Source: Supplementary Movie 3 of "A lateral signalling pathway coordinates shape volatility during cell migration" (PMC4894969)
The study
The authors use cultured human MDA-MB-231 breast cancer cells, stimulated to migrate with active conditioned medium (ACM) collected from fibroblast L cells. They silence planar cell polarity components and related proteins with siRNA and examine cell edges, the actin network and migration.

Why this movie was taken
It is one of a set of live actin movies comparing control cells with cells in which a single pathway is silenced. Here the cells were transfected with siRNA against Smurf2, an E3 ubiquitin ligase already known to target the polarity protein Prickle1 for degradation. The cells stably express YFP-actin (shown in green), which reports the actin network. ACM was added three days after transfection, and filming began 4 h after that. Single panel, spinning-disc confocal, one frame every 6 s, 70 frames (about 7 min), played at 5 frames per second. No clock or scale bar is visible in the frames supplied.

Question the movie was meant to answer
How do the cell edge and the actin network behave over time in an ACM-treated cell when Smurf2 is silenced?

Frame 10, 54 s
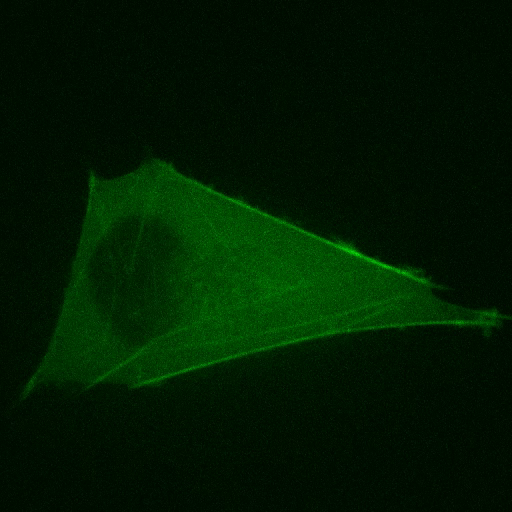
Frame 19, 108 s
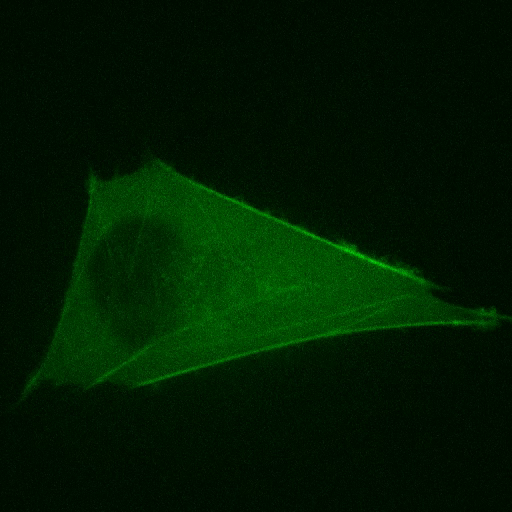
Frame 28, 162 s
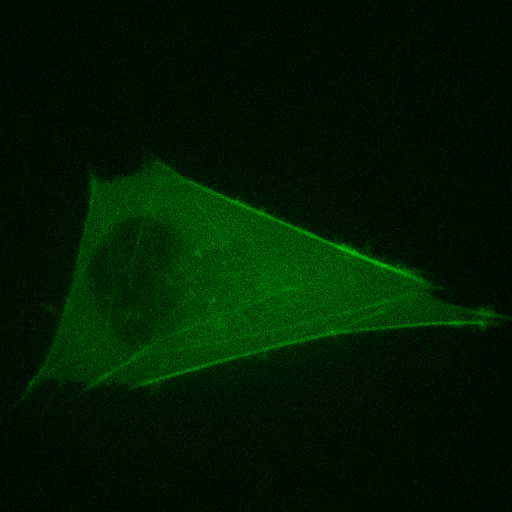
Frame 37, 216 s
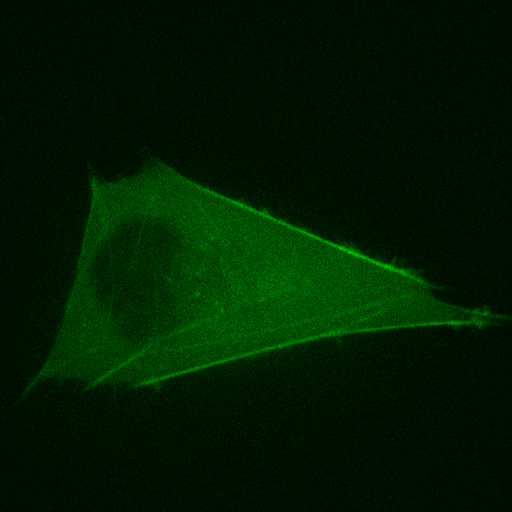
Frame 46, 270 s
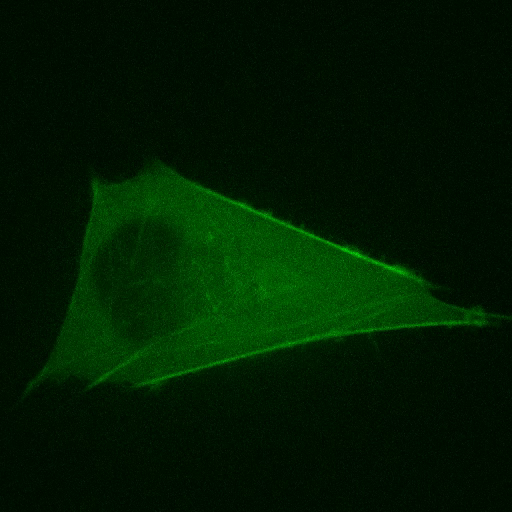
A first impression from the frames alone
Actin assembly rises at several separate sites within about a minute and a half, as if the cell passed through a shared burst. Seen: from about 96 to 186 s the upper-cable ruffles become taller and more crowded, the arc between the upper corners becomes serrated, tufts appear outside the lower cable and nuclear-side edge, and a bright cluster forms between nucleus and tapered end. By about 264 to 306 s the arc is smooth and the upper-cable ruffles are low. Inference: widely spaced sites active together suggest a shared, cell-wide input (for example a Rac, calcium or phosphoinositide pulse) rather than independent local events. If so, the silenced cell keeps a general drive for protrusion but cannot focus it at one edge. One burst in one cell may be coincidence.

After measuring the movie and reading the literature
Scattered edge ruffles, not a proven cell-wide burst
In one slow-moving cancer cell, two of five measured stretches of edge ruffled for a while at about the same time and the other three kept their own timing, so the apparent cell-wide burst of actin assembly is not established beyond coincidence.

The cell is an elongated triangle braced by two straight actin cables, filmed for seven minutes after Smurf2 silencing. The first reader saw several distant sites become active together between about 96 and 186 s and proposed a cell-wide input. This is one event in one cell; without a signalling sensor or a second Smurf2 actin movie, its cause cannot be tested here.

Part of the description holds. The arc between the upper corners is smooth until about frame 14, then throws out small protrusions (ruffle area 0.03 to 0.88). The distal upper cable rises from 0.78 to 1.24, starting at frame 16 and peaking at 22. Background, intensity, jitter and cable width show no step that could create this.

The other three of five edge sites do not show a burst. The lower cable begins to ruffle in the window but keeps increasing to frame 53. The nuclear-side edge becomes active mainly after frame 53; the earlier tuft is one faint structure. The proximal upper cable is most active at the start. The cytoplasmic cluster is present from the beginning.

I tested synchrony by shifting each edge sector's trace independently in time. Seven of 20 sectors were enriched in the window, against 4.3 by chance (p=0.11); allowing any window, p=0.93. The burst statistic gave p 0.07-0.36 over 12 full-length settings.

Some results lean the other way. The burst statistic always peaks at frames 22-24, and trimming the ends lowers p to 0.046-0.21. Fast detrending gives a small positive correlation (p down to 0.004), which persists without the three most enriched sectors. The Pk1 movie first looked synchronised as well (burst p 0.006-0.055), but this disappeared after trimming. Control and Arhgap21/23 movies were negative. The correlation test has little power for a 1 SD pulse. A weak shared input therefore remains possible, but is not supported.

The best reading is local, largely independent ruffling with two sites coinciding. A calcium-driven actin reset fits poorly, because no clear perinuclear rise with cortical loss is seen.

The paper does not report such a burst. It calls these cells static with no protrusive activity, and its kymographs sample only two tips; Supplementary Figs 1 and 6 measure knockdown, speed and shape. In this one cell, low but real ruffling occurs elsewhere, consistent with the paper's non-zero cortactin edge. That is a modest caveat, not a new mechanism.

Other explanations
1. Shared biochemical input (Rac, phosphoinositide, calcium). For: arc and distal cable start at frames 15 and 16 and correlate (r 0.61 raw, 0.55 and 0.40 detrended); trimmed burst p 0.046-0.21. Against: 3 of 5 edge sites lack a transient peak; full-length burst p 0.07-0.36. Mechanism untested. About 13%.
2. Calcium-mediated actin reset specifically. Predicts perinuclear actin rise with cortical loss (PMC5140269). Perinuclear ring changes only 62-64 grey levels and edge ruffling rises. Under 2%.
3. Illumination, focus or registration artefact. Against: checks. May contribute to the weak fast correlation. About 4%.
4. Slow retraction. Phase shift about 3.3 and 5.3 px by frame 66, left edge about 10 px. May help lower-cable and late left-edge ruffles; as main cause of the window's rise about 6%.

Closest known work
NEAREST OPENED: PMC6413885 (by keyword), Dictyostelium excitable signalling/actin waves; PIP2 reduction synchronises waves into a cell oscillator, and RacGEF1 recruitment gives immobile cells with ruffles all round. Same: common drive, ruffling without migration. Differs: organism, engineered perturbation, repeated cycles. Left as new: nothing established, only one unreplicated coincidence of two sites.
PMC4894969 (source, by keyword): same movie, called non-protrusive; no timing analysis.
PMC5140269 (by keyword): calcium actin reset with perinuclear/ER rise and cortical loss, absent here.
PMC8942371 (by keyword): Rac1/RhoA in local protrusion-retraction cycles; no distant-synchrony test in the passages read.
PMC4766498, PMC10724141: abstracts only.

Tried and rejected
Edge kymographs; fixed-contour sectors (correlation p=0.088) and moving-contour sectors; 10-24 sectors, three detrendings; site test; window scan and leave-out; end-trimming, which lowered p for this movie and removed the Pk1 result. Fixed contours place the retreating edge in the band early on, so moving contours are preferred. Checks hit a name clash; a check's numbers had printed, and a check completed a check. The inserted-pulse control was run on the fixed-contour correlation test only, not on the burst or window statistics. Activity scaled to cell intensity: this cell 0.017, control 0.035, Pk1 0.037, Arhgap 0.041; one cell each, so only a rough comparison. Dim ruffles may be missed.

